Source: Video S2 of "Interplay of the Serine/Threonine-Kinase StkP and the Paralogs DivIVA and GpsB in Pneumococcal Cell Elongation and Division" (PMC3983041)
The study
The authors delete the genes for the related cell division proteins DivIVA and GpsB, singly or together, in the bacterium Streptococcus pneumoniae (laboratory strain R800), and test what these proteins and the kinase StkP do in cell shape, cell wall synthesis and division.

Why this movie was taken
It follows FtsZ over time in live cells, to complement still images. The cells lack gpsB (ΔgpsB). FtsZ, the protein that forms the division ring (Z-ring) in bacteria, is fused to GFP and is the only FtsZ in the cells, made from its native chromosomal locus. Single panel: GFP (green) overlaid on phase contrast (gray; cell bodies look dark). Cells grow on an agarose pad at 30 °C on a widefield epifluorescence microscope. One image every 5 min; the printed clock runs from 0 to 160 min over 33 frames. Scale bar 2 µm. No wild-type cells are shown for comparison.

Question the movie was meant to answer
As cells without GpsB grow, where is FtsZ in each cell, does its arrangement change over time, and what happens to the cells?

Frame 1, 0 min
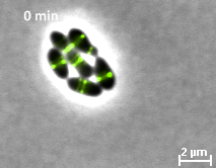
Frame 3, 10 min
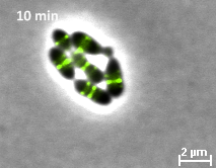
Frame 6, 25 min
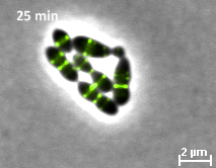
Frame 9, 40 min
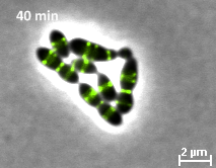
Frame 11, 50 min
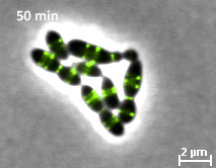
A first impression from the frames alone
Every working septum of the longest cell lies toward the same tapered end, while rings in its wide body do not constrict. Seen: small compartments pinch off this end in succession (about 0-10, 30-60 and 70-110 min), and the late off-centre waist at 145 min also lies toward it. The brighter bands of the wide body persist or rearrange for over an hour without a comparable furrow, and the blunt pole never cuts off a compartment. So constriction here does not follow the amount of FtsZ. Inference: a narrow girth, pole age or leftover septal machinery may make a site permissive, and each unequal division may leave another narrow end, repeating the error.

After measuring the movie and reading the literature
Long GpsB-less cell pinches mainly at one end
In one long pneumococcal cell lacking GpsB, all four pinches lay towards the thin end, but the fourth formed in the full-width body on a strong FtsZ band, and both neighbouring wide cells that were followed pinched on two sides, so neither a narrow end nor one-sidedness is a rule.

What this movie cannot test: pole age, DNA position and septal enzymes are not visible, there is no wild-type time-lapse, and only one long cell is followed. The cause of the pattern is open.

Pneumococci lacking GpsB grow long and wide with several FtsZ bands. The first reader saw the longest cell pinch only towards its thin end while bright rings in its wide body did nothing, and proposed that narrow girth or pole history licenses constriction.

In this one cell, 4 of 4 deep pinches do lie towards the thin end: three small compartments whose rings are 9-11.5 px across (0.5-0.7 µm), and then a waist. The blunt pole never pinches before lysis at 145-150 min. For about 105 min the 15-18 px body makes no deep furrow, only a shallow waist that relaxes.

The wide body does constrict later. From about 110 min its girth falls from 14.5 to 9.5 px at a strong FtsZ band, though the waist is not closed at lysis. Against my reading, a second late body band nearly as dense only reaches 15.5 px, and dim ring 3 closes. FtsZ density alone does not decide.

Both wide neighbours that I followed pinch on two sides. The right cell closes a ring from 16 to about 5 px between 5 and 55 min, then narrows at two sites flanking its middle. The left cell pinches at both ends, the dim lower ring closing first. In all, 5 followed sites starting at about 14 px or wider narrowed, so a narrow end is not required. It may still speed closure.

At the recheck I measured band extent along the cell. Pinching bands span about 4-8 px; the bright body band spans 6-15.5 px before it furrows. Compactness helps, but the ranges overlap: a 5.5-8 px late body band did not furrow deeply, and a compact dim band gave only the shallow waist. The comparison was made after the outcome was known.

The other movie is one still cell with slender segments at both ends. The source paper uses this movie as Fig 3C and marks this cell until death; it reports hampered constriction, splitting helices and bursting, not repeated end septa. Its SEM shows one cell with a round body at both ends. Fig S4 offers no imaging control; Fig 5 shows stills only. Unequal division is known after pneumococcal EzrA depletion, and slower division of wide cells in E. coli.

What remains is a description of one lineage: unequal septation in a division mutant, one-sided in one cell and not in two neighbours.

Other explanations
1. Local girth gates constriction (about 20% as main cause, more plausible as a modifier of speed). For: rings 2 and 3 appear at 10-11.5 px and close, while the 15-18 px body has no deep furrow for about 105 min; E. coli divides more slowly when wide, and imposed necks promote division. Against: 5 followed sites at about 14 px or wider narrow, 3 of them to 7.5 px or less. Taper and septation are circular.

2. Pole age or leftover septal machinery at the tapered pole (about 8%). For: 3 successive small septa there. Against: 2 of 2 wide neighbours pinch on two sides. Untestable here: pole age and enzymes are not visible.

3. Nucleoid position blocks the middle and spares the ends (about 12%). DNA is not imaged in this movie, so untestable. EzrA depletion in pneumococcus gives larger cells attached to smaller ones and minicells lacking DNA.

4. Artefact (about 5%). Overlay scaling and touching neighbours distort single values, but necks and body are plain in phase and the main bands survive outer-edge measurement.

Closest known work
Nearest: PMC3983041 (opened, the source). Same cell and movie; reports failed constriction, multiple bands and helices, bursting. What is left: the order and side of this one cell's pinches and their girths.

PMC8687745 (opened, passages read): pneumococcal EzrA depletion gives larger cells attached to smaller, non-medial FtsZ rings and minicells lacking DNA. Same kind of unequal division; different protein, no repeat-at-one-end tracking in the passages read.

PMC7576201 (opened, passages read): E. coli in channels; wide cells divide more slowly, local necks promote division. Same idea as the width inference; different organism, imposed geometry.

PMC6386697 and PMC3438161: search listings only, not opened. Land et al. 2013 (GpsB depletion, multiple unconstricted rings) is known only through the source's discussion.

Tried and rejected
- Strict girth gate: rejected by the right cell's ring closing from 16 px and the long cell's fourth furrow.
- One-end rule for the mutant: rejected by 2 of 2 neighbours and by SEM of one cell with bodies at both ends.
- FtsZ density alone as predictor: fails both ways (dim ring 3 closes; a dense late body band does not furrow deeply).
- Ring compactness as a clean predictor, run at the recheck: helpful but overlapping.
- Overlap from the cell below as the whole source of the body band: rejected by the outer-edge check.
- Four septa on one side as a statistical test: rejected, one cell and dependent events.
- Tracing the fourth furrow's band before frame 22: abandoned, bands split.
- Left-cell mid widths in a check: discarded, merged with a neighbour.

